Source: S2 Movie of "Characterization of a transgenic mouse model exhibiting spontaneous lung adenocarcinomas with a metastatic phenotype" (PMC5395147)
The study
The authors characterise FVB mice carrying the envelope protein (Env) of jaagsiekte sheep retrovirus under the lung-specific SPC promoter, which develop spontaneous lung tumours. They examine tumour histology, micro-CT and gene expression, and culture tumour cells from mice of different ages.

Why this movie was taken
It shows cultured tumour cells from 6-month-old mice (Tg-6m); a companion movie shows cells from 3-month-old mice (Tg-3m). Cells were plated at 100,000 per well in a 6-well plate, left to adhere overnight, and filmed by label-free phase holographic microscopy (HoloMonitor M4) for 24 h. The methods give one image per 30 min, but the file has 287 frames (about 127 distinct), so the frame interval is uncertain. Single panel, tilted 3D-style view. Colours follow the printed bar, 0.71 µm (dark/yellow) through red and cyan to 4.01 µm (blue), probably cell thickness; they are not fluorescent markers. Scale line: 193.4 µm in total.

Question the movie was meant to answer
What shapes do Tg-6m cells take, and how do they move, over 24 h?

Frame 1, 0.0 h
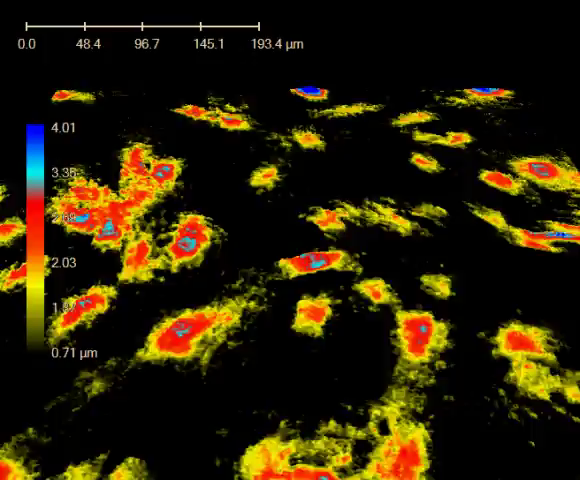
These are cells cultured from lung tumours of 6-month-old mice in which the SPC promoter drives the retroviral envelope protein Env, mainly in alveolar type II cells. In other work, Env's cytoplasmic tail activates PI3K-Akt and MAPK signalling, which promotes proliferation and can loosen epithelial organisation. A type II cell normally sits cuboidal and polarised in an epithelium. On plastic, a cell instead grips through integrin adhesions, pushes out actin-rich lamellae and pulls its rear forward with actomyosin. The film asks which shapes these cells adopt and how they travel.

After overnight attachment, most cells are already adherent and spread. Their centres, probably where the nucleus lies, reach about 2.5-3.5 µm and slope into margins near 1 µm. Phase delay depends on refractive index as well as thickness, so these heights are approximate, and the thinnest lamellae may go undetected.

The population is mixed: compact polygonal cells, elongated cells with thin extensions, and one multicellular cluster whose members touch, though touching does not prove mature junctions. In the close-up, a thick-bodied cell connects through a thin, ragged sheet toward a neighbour, either a protrusion or overlapping margins. Elongation suggests polarity, but a single frame cannot show migration, and the tilted view foreshortens distant cells.

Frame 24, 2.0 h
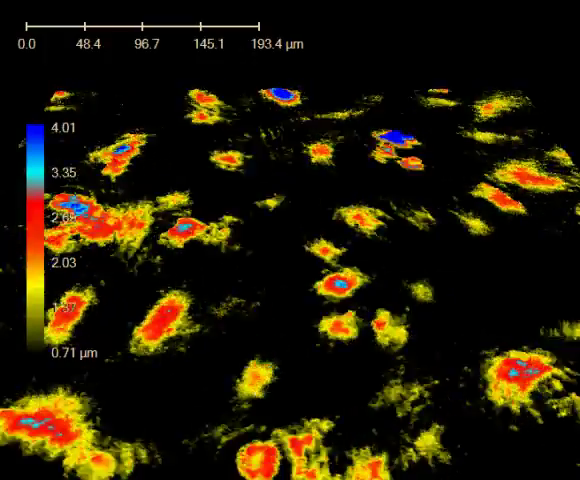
The tumour cells are remodelling their adhesions and moving mostly as individuals; they travel in different directions, so stage drift cannot explain it. One compact cell crosses tens of micrometres of open substrate without becoming a long spindle, so elongation is not required for travel here.

The large cell with the ragged sheet loses that contact: the sheet thins, leaves an isolated faint patch, and the body becomes a smooth oval. This favours a protrusion of its own, now withdrawn or too thin to detect, probably as adhesions released and actomyosin pulled the margin in. The neighbouring spindle shortens into a compact, thick-centred cell, so shape is a changeable state.

The cluster also loosens, its upper members pulling apart from the rest, which suggests weak or short-lived adhesion. Late on, a thin distant cell's site shows material reaching about 4 µm beside smaller pieces; mitotic rounding, detachment or death could each explain this.

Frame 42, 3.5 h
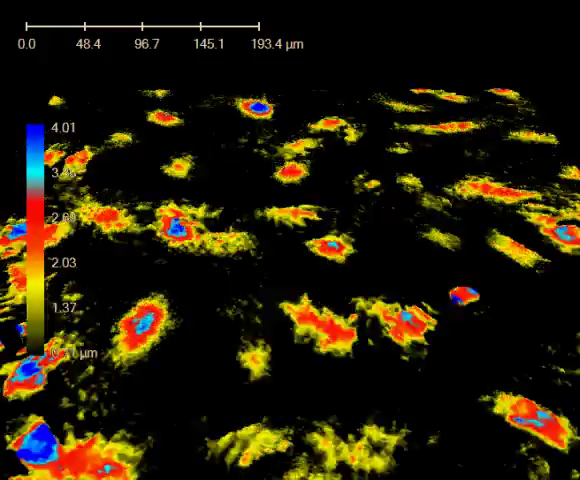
The tumour cells keep switching between travelling and reshaping, and protrusions now predict direction. A cell entering the open area on the right first points a fine process inward, then follows it as a broader, ragged cell for tens of micrometres, more than the small common shift late in this interval. This fits actin-driven protrusion at the leading edge. A small, thick body appears behind it; it could be a shed fragment or a separate detaching cell.

The large ragged cell nearest the viewer on that side becomes a spindle, so shape also changes toward elongation, while an oval cell stays almost put and only thickens centrally.

At the lower left, a spread cell rounds up within about half an hour to at least 4 µm, the top of the scale. An hour later two thick bodies, both near 4 µm, lie on either side of its place, tens of micrometres apart. Mitosis is therefore plausible, but no cleavage is seen, and one body could be a neighbour that moved in or a detaching cell. The earlier distant thick material has gone, leaving thinner pieces, so its fate stays unresolved.

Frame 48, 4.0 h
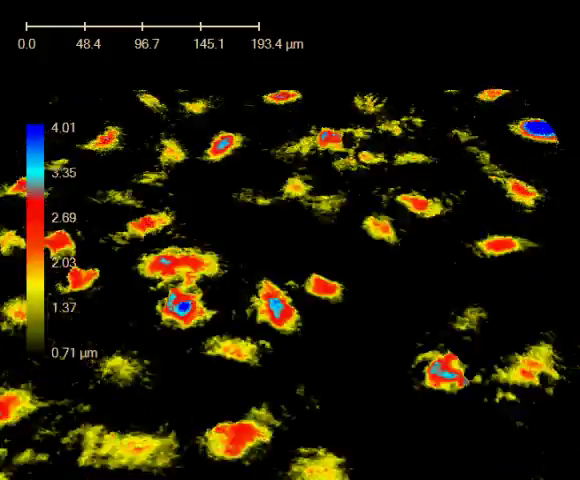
The tumour cells show no measurable change here: the first group stays unchanged, then nearly every cell is replaced at once by a differently arranged population. No crawling or reshaping could do that across a whole field, so the movie has almost certainly jumped to another field. The fates of the thick lower-left bodies and the small thick body therefore remain unknown. One image per half-hour continues across the change, so it breaks the identity of the cells rather than the clock.

The new population is again mixed, but most cells are separate and compact, with fewer long spindles. That is local variation, not a shift over time. A broad, crescent-shaped cell, or two overlapping ones, joins a thick-centred neighbour through a narrow bridge; this could be a protrusion, a contact or recently divided cells. Other cells lie flat near 1-2 µm, probably well spread, while one distant smooth cell reaches the scale's top, consistent with mitotic rounding or weak attachment.

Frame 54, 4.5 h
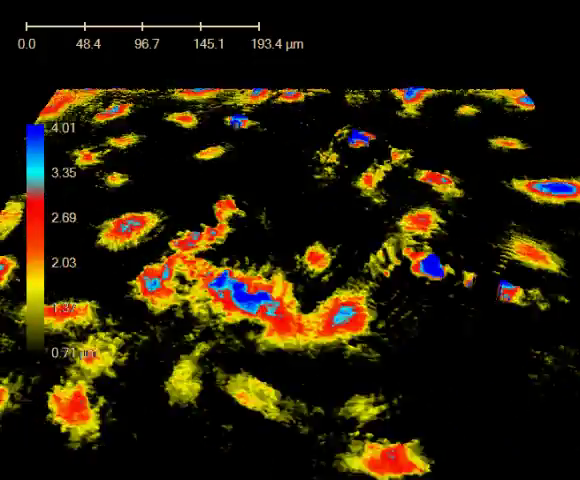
The tumour cells do nothing measurable before this interval ends: every cell keeps its shape and place, then the whole population is replaced at once, so the movie has very probably jumped fields again. The differences cannot be read as cells gathering or thickening, and no cell can be followed from before this point.

In the new population, several cells form a chain well over 100 µm long. Their bodies stay about 2-3 µm thick where neighbours meet, with a central ridge near 4 µm, so they abut closely or overlap. Some Tg-6m cells may therefore keep epithelial-type adhesion, perhaps through cadherins, or be siblings that stayed together; junctions are not visible here. Around the chain, single cells are oval, spindle-shaped or flat near 1-2 µm.

A few small, compact bodies reach the scale's top, consistent with rounded, dividing, dying or loosely attached cells. The regular ripples near one are probably interference fringes, not filopodia.

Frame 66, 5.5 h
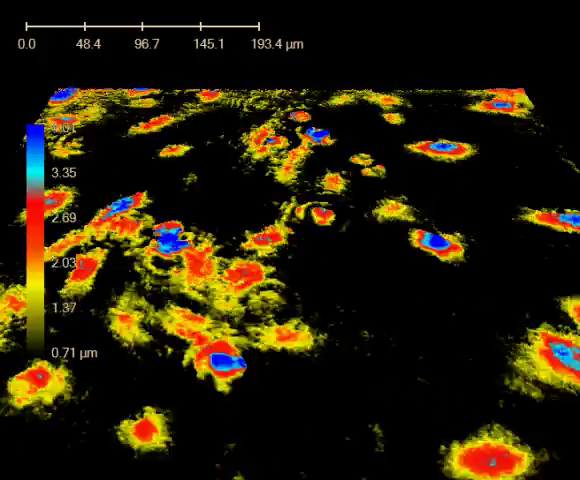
The chain of tumour cells is coming apart into individuals. Its cells remain recognisable after a shared displacement of the whole field, which is not migration. Relative to one another, the end cell nearest the open area loses its thick connection to the middle, leaving only thin material between them, and the opposite end cell narrows into a separate oval. The central ridge resolves into a compact body near 4 µm beside a flatter cell. These contacts are therefore short-lived, weakening the suggestion of stable epithelial adhesion; weak junctions or mere overlap fit better, with cell traction probably pulling neighbours apart.

Contact also forms: a blocky cell nearer the viewer first extends a thin margin toward the group, then closes roughly 20 µm, beyond the shared shift, to abut a flat neighbour, its core thickening to about 4 µm. Protrusion-led crawling explains the approach; contraction or early rounding could explain the thickening.

This population can be matched cell by cell through the field displacement, which was impossible at the two earlier replacements, so those were real changes of field and this is the same group followed on. With one image per half-hour, speeds can only be rough.

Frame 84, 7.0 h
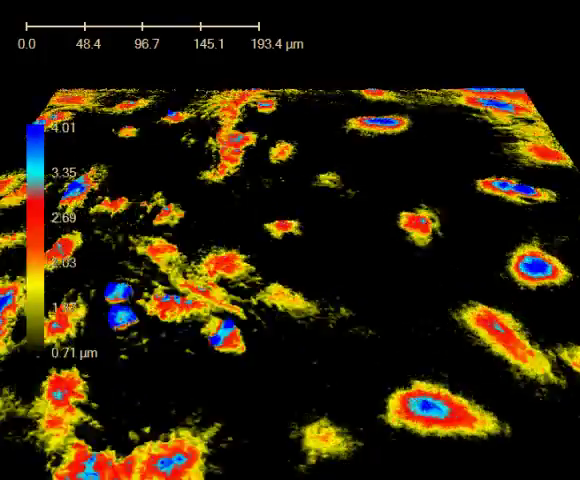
A dividing tumour cell is one explanation for the clearest change, but not a secure one. A flat cell beside the loosening group, peaking near 2-2.7 µm, first lengthens, then is replaced at about the same place by two compact, similar-sized bodies of about 3.5-4 µm. Mitotic rounding followed by cytokinesis fits: the cell releases most adhesions, the cortex stiffens and an actomyosin ring pinches it. Rounding and cleavage would fall between half-hourly images. However, a tall body within the group vanishes in the same step, and the pair has sharp edges with almost no adherent rim, so loose cells that drifted there are a real alternative.

The blocky cell rounds beyond the scale's top, becomes an oval, then shrinks and partly thins. This favours early rounding over simple contraction, but no clear daughters appear, so detachment or death remains open.

Elsewhere, after allowing for the shared field shift, a broad cell near the open area has become a spindle, and the large oval nearest the viewer grows a tapered end while its core thickens. The group keeps thinning into separate cells, yet a lower-left cell extends a process toward large neighbours and then joins them, again protrusion before contact.

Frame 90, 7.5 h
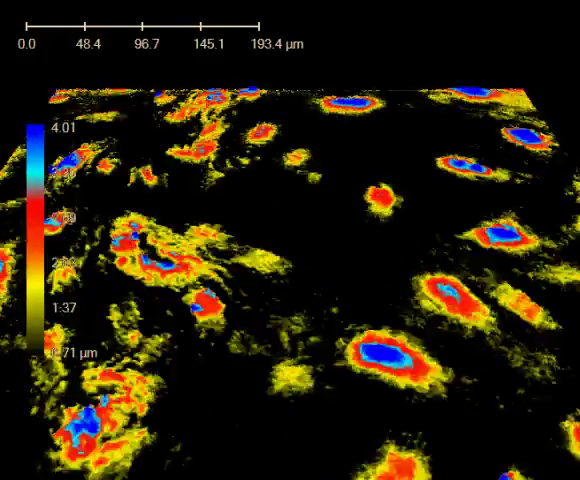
The tumour cells are mostly contracting and reshaping in place; the common displacement of nearly all neighbours is a field shift, not migration. After allowing for it, the spindle near the open area shortens into a broader oval with a thicker core, so its elongation was again temporary. The large oval beside it keeps its taper while its core thickens beyond 4 µm, and the rounded cell behind grows a pointed process. Actomyosin pulling in thin margins would explain the first two, local actin protrusion the third.

The presumed daughter pair is gone from its place. Thicker patches now lie on the near edge of the loose group, which has become a ring around a gap. The daughters may have flattened and joined it, but detachment of loose bodies fits at least as well.

At the lower left, the joined cells now form a thick core with ragged sheets, suggesting contraction or overlap. All this falls within one image step, so its order is unknown.

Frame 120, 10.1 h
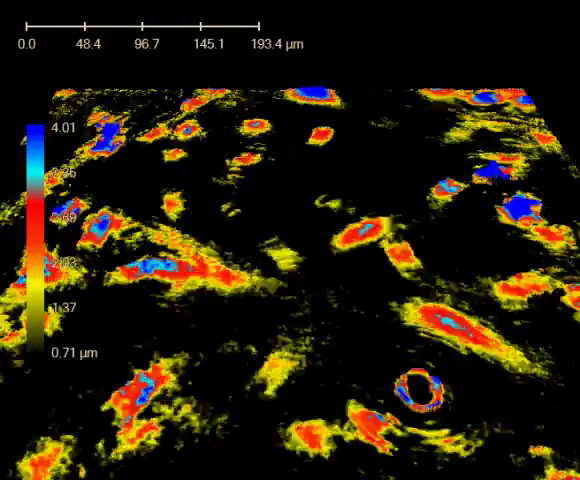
Several tumour cells appear to be entering or completing mitosis, though the images are too widely spaced to show cleavage. A long oval at the far side of the open area makes a fair case: at about 9 h it shortens into a compact disc at the scale's top, and by about 10 h two bodies lie there, about 3.5 and 4 µm thick and tens of micrometres apart. A flat cell nearest the viewer, peaking near 2.7 µm, also rounds to the scale's top; a touching body of only about 2.3-2.9 µm stays beside it, and they end as separate cells 2-3 µm thick. Division with unequal respreading fits, but so does one cell rounding and flattening again beside a neighbour. A flat cell farther back thickens and then gives way to flatter neighbours.

The large tapered oval withdraws its tail and becomes a thick, compact disc, so its earlier thickening was probably early rounding rather than simple contraction. Its final "hollow" centre is likely a phase-reconstruction failure in a tall cell; mitosis or detachment could follow.

Meanwhile its neighbour steadily lengthens into a spindle, and two small cells, one newly elongated, the other having crawled inward and shortened, meet end to end. The left-hand ring collapses into elongated strands.

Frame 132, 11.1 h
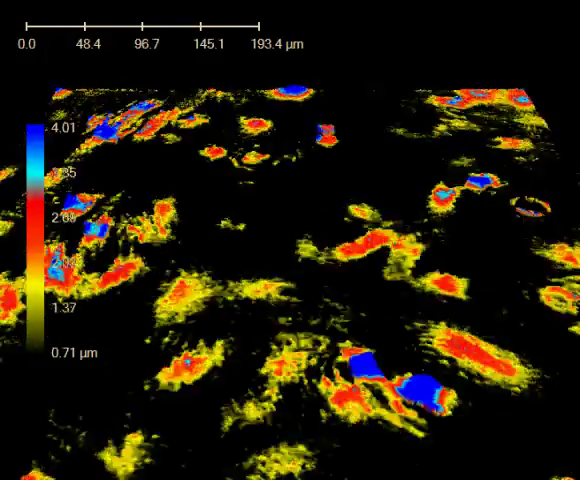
The large rounded tumour cell nearest the viewer has very probably divided, which favours mitosis over the detachment I left open. Over two image steps its disc gives way to a wider, broken outline with thick ends apart, then to two similar bodies at the scale's top joined by a thin strand. That order fits spindle elongation followed by cytokinesis, with the strand perhaps an intercellular bridge; a flat neighbour lies close, so it could also be overlapping margin. The daughters have not yet respread. Across the open area, a thick compact cell takes on the same hollow outline, so it may be rounding too.

Migration continues nearby: a cell elongates and thins as it crosses tens of micrometres inward, then shortens beside the end-to-end pair. One member of that pair spreads into a ragged sheet. The long spindle loses its ridge near 3 µm and shortens, while the left-hand strand separates into distinct cells, again showing weak cohesion.

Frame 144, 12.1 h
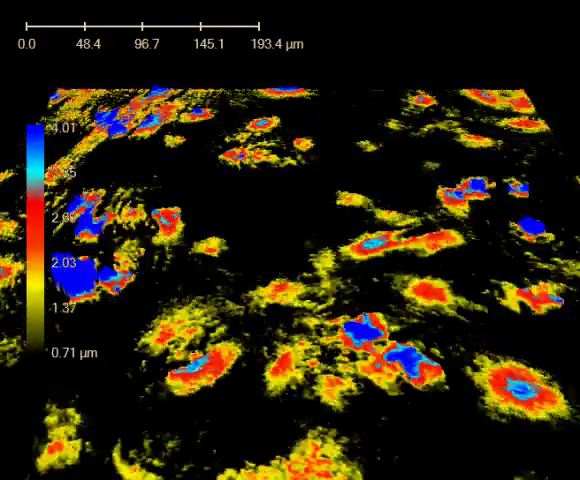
The two presumed daughters are now re-adhering, which makes division of the large rounded cell much more secure. Their cores stay at the scale's top, but each first gains a thinner rim, then loses its smooth outline as the tall core shrinks and the margin widens. Falling cortical tension, renewed integrin adhesion and actin-driven spreading after mitosis would do this; dying or loose cells should not respread. The strand is lost among touching margins.

Across the open area, the hollow-looking cell gives way to one thick body on its far side, then a second on its near side. Anaphase separation would fit, but an arriving neighbour or poor phase reconstruction remains possible.

The spindle beside the daughters moves away, shortening into an oval as its core rises from below 3 to about 3.5 µm, suggesting contraction or early rounding. In the end-to-end pair, one cell withdraws its ragged sheet and elongates in line with its partner. On the left, a cell with a core near 3.5 µm first touches a thinner neighbour, then rises beyond the scale's top as a broad, compact body distinct from it, which looks more like mitotic rounding than a merger.

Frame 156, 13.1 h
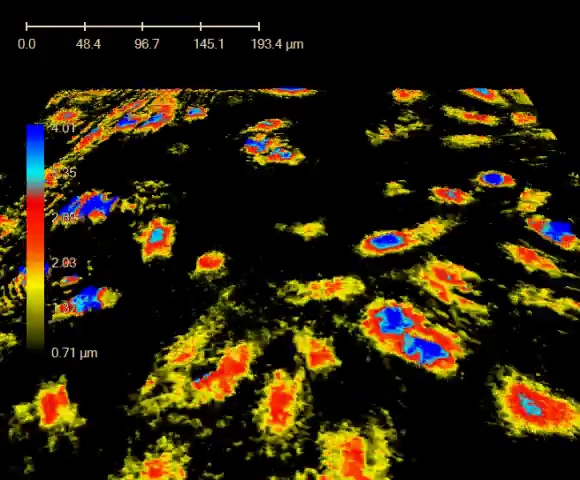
The presumed daughters are still respreading and stay side by side. Their tall cores shrink while the rims, about 2-3 µm thick, widen and meet, until the pair shares one oval outline. That further supports division; the shared rim could be overlap or early adhesion, as junctions are not visible. The flat cells beside them draw away, one becoming longer and thicker toward the viewer.

The end-to-end pair loses its broad contact. One member's core rises from about 3.5 to 4 µm, leaving a thin tail, while its partner has probably crawled outward, since a similar cell appears beyond it. The nearby oval flattens, lengthens and becomes ragged, so my suggestion that it was beginning to round was wrong; contraction was likelier.

Across the open area, two abutting thick bodies become separate ovals, consistent with division but also with neighbours parting. The tall left-hand body turns within one image step into a broken, hollow ring, then thin fragments. The dividing cell nearest the viewer passed through the same outline, so phase reconstruction has probably failed in another tall, rounded cell; mitosis is likely, though detachment is not excluded.

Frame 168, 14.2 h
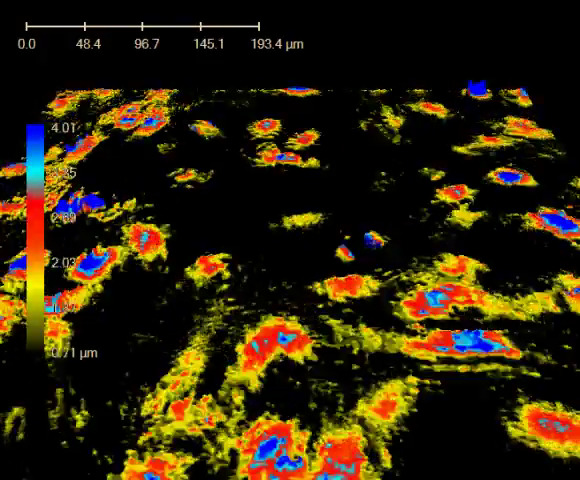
A second tumour cell has probably divided, while the first presumed daughters finish respreading and separate. On the left, the broken ring gives way to two bodies at the scale's top, side by side, which both gain thinner rims. Rounding, lost outline, paired tall bodies and re-adhesion follow in the same order as in the first division, although one body is partly hidden at the field edge.

The earlier daughters' shared margin first distorts as the nearer one lengthens away from the other, then a gap opens between them. The farther daughter's core falls from the top of the scale to about 3-3.5 µm; the nearer one becomes a spindle with a faint process reaching toward the group beside it. This fits post-mitotic recovery of front-rear polarity, with actin protrusion and traction pulling the sisters apart. The shared rim was therefore overlap or short-lived contact. The spindle's abrupt straight edge may partly be a phase-reconstruction error.

The thick oval with the tail vanishes in one image step, leaving two small, thick pieces nearby. Death, detachment, or rounding with failed reconstruction all remain possible; clear daughters are not visible.

Nearby, a flat, elongated cell shortens and thickens, consistent with contraction, while another probably meets its strand-like neighbour, forming an arch with two thicker cores.

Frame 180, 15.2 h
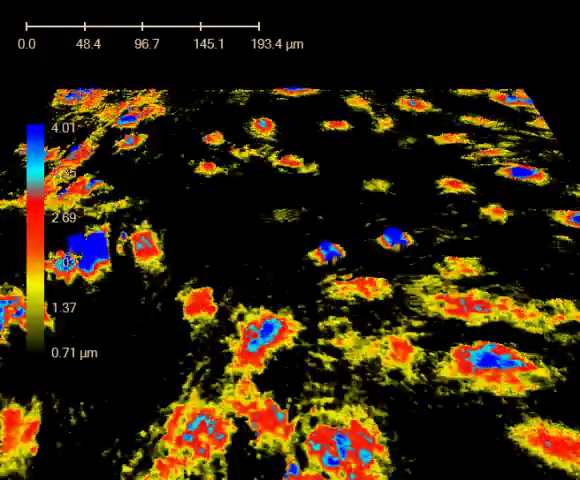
The tumour cell that vanished last time now looks more likely to have divided than died. Its two small pieces first appear only as broken outlines, probably because phase reconstruction failed in tall, rounded bodies. They then return as two similar cells near 4 µm, more than twice as far apart and with thinner rims. Cytokinesis, separation and early re-adhesion would produce this, though no furrow is resolved and loosely attached neighbours remain possible.

The earlier daughters keep diverging in shape. The nearer one loses its spindle form, shortening into a thick-cored oval and then spreading a thin margin, while its sister flattens and stretches to about 2-3 µm. Polarity after division was therefore temporary.

The arch pulls in its side arm and becomes a compact cell with a 4 µm core, so it may have been one cell, contrary to my suggestion that two had met. Later, thin material links it to a newly distinct neighbour nearer the viewer, through contact or overlap.

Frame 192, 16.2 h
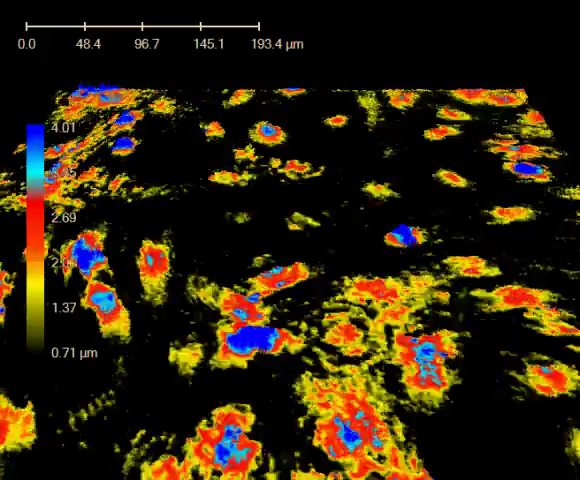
The tumour cells make and break contacts within about an hour. The former arch cell lengthens along its link to the neighbour nearer the viewer until both form one column, then the link is lost and a broad body at the scale's top remains, beside two thinner cells. Actomyosin contraction or early rounding, with cell overlap adding thickness, would explain this.

The tall left-hand mass, where the two presumed daughters there had come together, first elongates, then becomes two cells, with cores near 3.5-4 µm. Sisters that overlapped and then parted fit better than another mitosis so soon.

The large thick-cored oval, the nearer daughter of the first division, gives way to two tall bodies, then to a cell near 3.5 µm and a flatter one farther off. Dividing again within about five hours is unlikely; a neighbour may have joined it, so paired tall bodies alone do not prove mitosis.

Of the later presumed daughters, one stays tall in place while the other is lost from its position. A tall, compact body briefly stands tens of micrometres away, where only a thin cell is seen before and after, and a new elongated cell lies nearer. The lost daughter may have drifted off loose or flattened into that cell, leaving the division uncertain.

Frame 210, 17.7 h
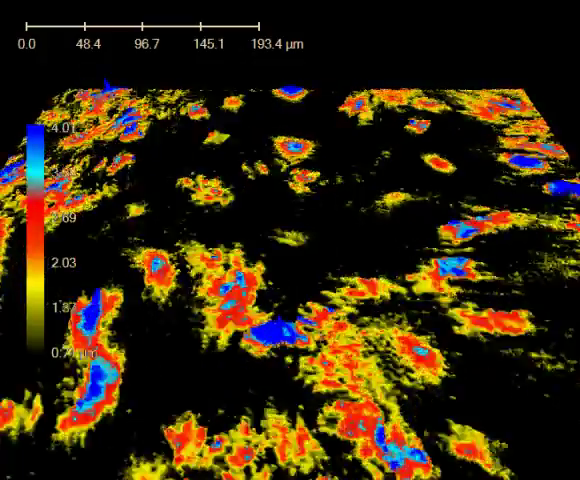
The left-hand pair of tumour cells now travels in tandem, led by a protrusion. The cells first join end to end, then the leader extends a ragged sheet of about 1-2 µm toward the viewer. Its body, core near 4 µm, then advances tens of micrometres into that space, with the follower still touching. A nearby oval cell barely moves, so this is true migration, probably actin protrusion followed by actomyosin traction. Contact can therefore persist during travel; as these two arose from the same tall mass, they may be sisters.

The tall presumed daughter across the open area grows a margin, then elongates into a polarised cell with a thick core at one end. Such re-adhesion argues against dying or loose material and strengthens that division.

Near the centre, the broad tall body lengthens and shortens without yielding daughters, so contraction or overlap now rivals early rounding. Its thinner neighbours form a V, then a ragged spread mass. The 3.5 µm cell to their right resolves into two diverging ovals. It does not round here, but tall bodies stood at this place shortly before and a flat neighbour lay against them, so parting neighbours are likelier than mitosis.

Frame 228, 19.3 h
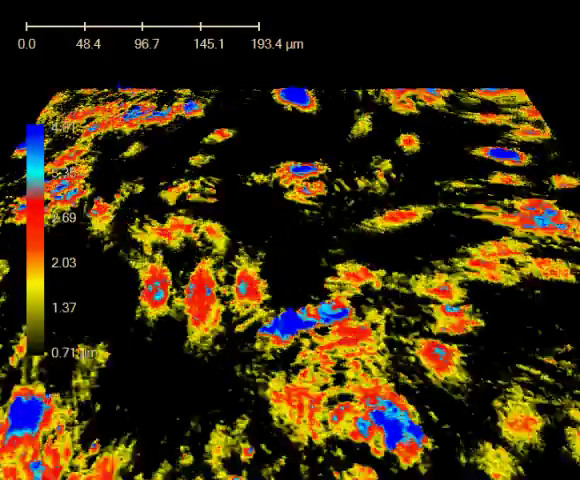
The left-hand pair of tumour cells keeps moving toward the viewer, but not in file. The follower slides alongside the leader until their tall bodies lie side by side, while a thin tail still ties it to the ground behind, ending in a flat patch near 1.4 µm. The tail then shortens and the body thickens beyond 4 µm into a compact block, leaving only faint material behind. This fits late rear-adhesion release and actomyosin retraction, with overlap perhaps adding height. Thus contact persists while cell order changes.

Near the centre, the ragged mass widens, then resolves into two ovals with cores near 3 µm. No full rounding preceded this, so parting neighbours are likelier than division. The tall body persists without clear daughters, while its neighbour thickens to about 4 µm and abuts it, probably by contraction.

Across the open area, the polarised presumed daughter probably elongates and flattens along its thin extension, reaching a thick neighbour, again protrusion before contact.

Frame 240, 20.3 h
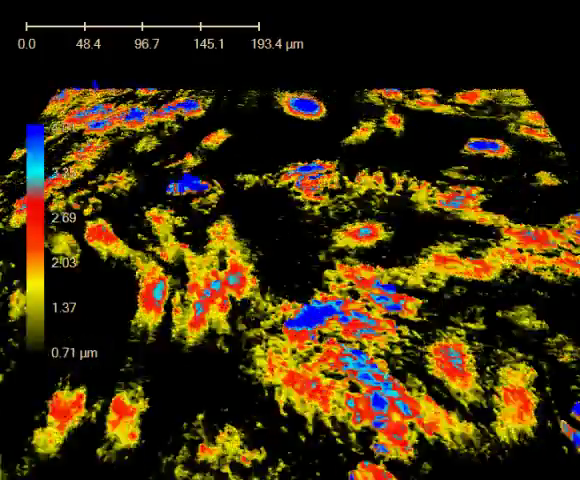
The tumour cells are building contacts across much of the field, though only loosely. To the right, separate flat cells about 2-2.7 µm thick lengthen and meet end to end, first as short strands, then as a chain well over 100 µm long that reaches the central group. Two cells beside that group first flatten into one thin sheet; then the sheet is gone and a cell near 4 µm abuts the group, so they probably crawled in and contracted or overlapped it. The arch behind the three ovals splits, and two of the ovals join at their margins. Such contacts have so far been short-lived, so stable junctions remain unproven.

The nearby spindle shortens as it travels inward, its core rising to about 3.3 µm, consistent with rear retraction. The large thick body nearest the viewer instead stretches into a broken ridge and sends out a thin margin.

The tall left-hand pair reaches the field edge and is lost, probably by leaving view; two flatter cells remain. Behind the ovals, a tall body appears in one image step where cells were about 2 µm thick: rounding or a loose arrival.

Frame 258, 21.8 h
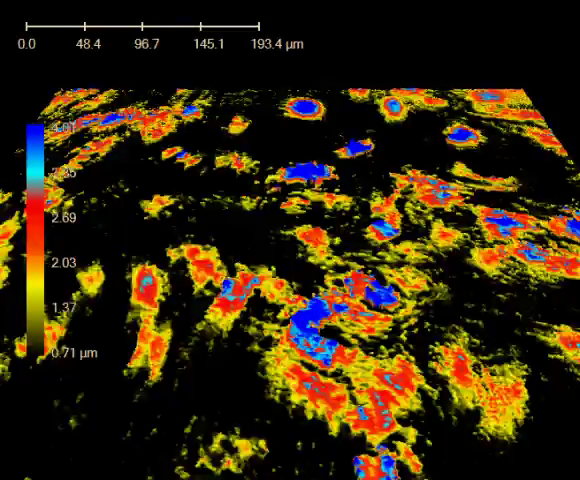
One flat tumour cell shows a full crawling cycle. It starts as one of the near left pair, about 2-2.7 µm thick, and first points a process toward the ovals. It then thins into a long spindle nearer 1.4 µm, and finally shortens into a thicker, forked cell touching the left oval, tens of micrometres from its start. Actin-driven extension followed by rear retraction fits; the oval barely moves.

The chain at the right breaks within one image step, so those contacts were short-lived. The joined ovals contract into a curved mass with cores near 4 µm, then part. Behind them, the tall body is gone after one step and two small, similar, sharp-edged bodies lie roughly 80 µm away, then vanish too. That distance is too great for crawling in half an hour, so loose, rounded material drifting fits better than division in place.

The isolated oval rounds to the scale's top, then two separated cells lie on either side of its place: possible mitosis, without a visible furrow. A cell beside the central group also rounds, but lengthens and rejoins without clear daughters. The large ridged cell flattens to about 2.5 µm, reversing its thickening.

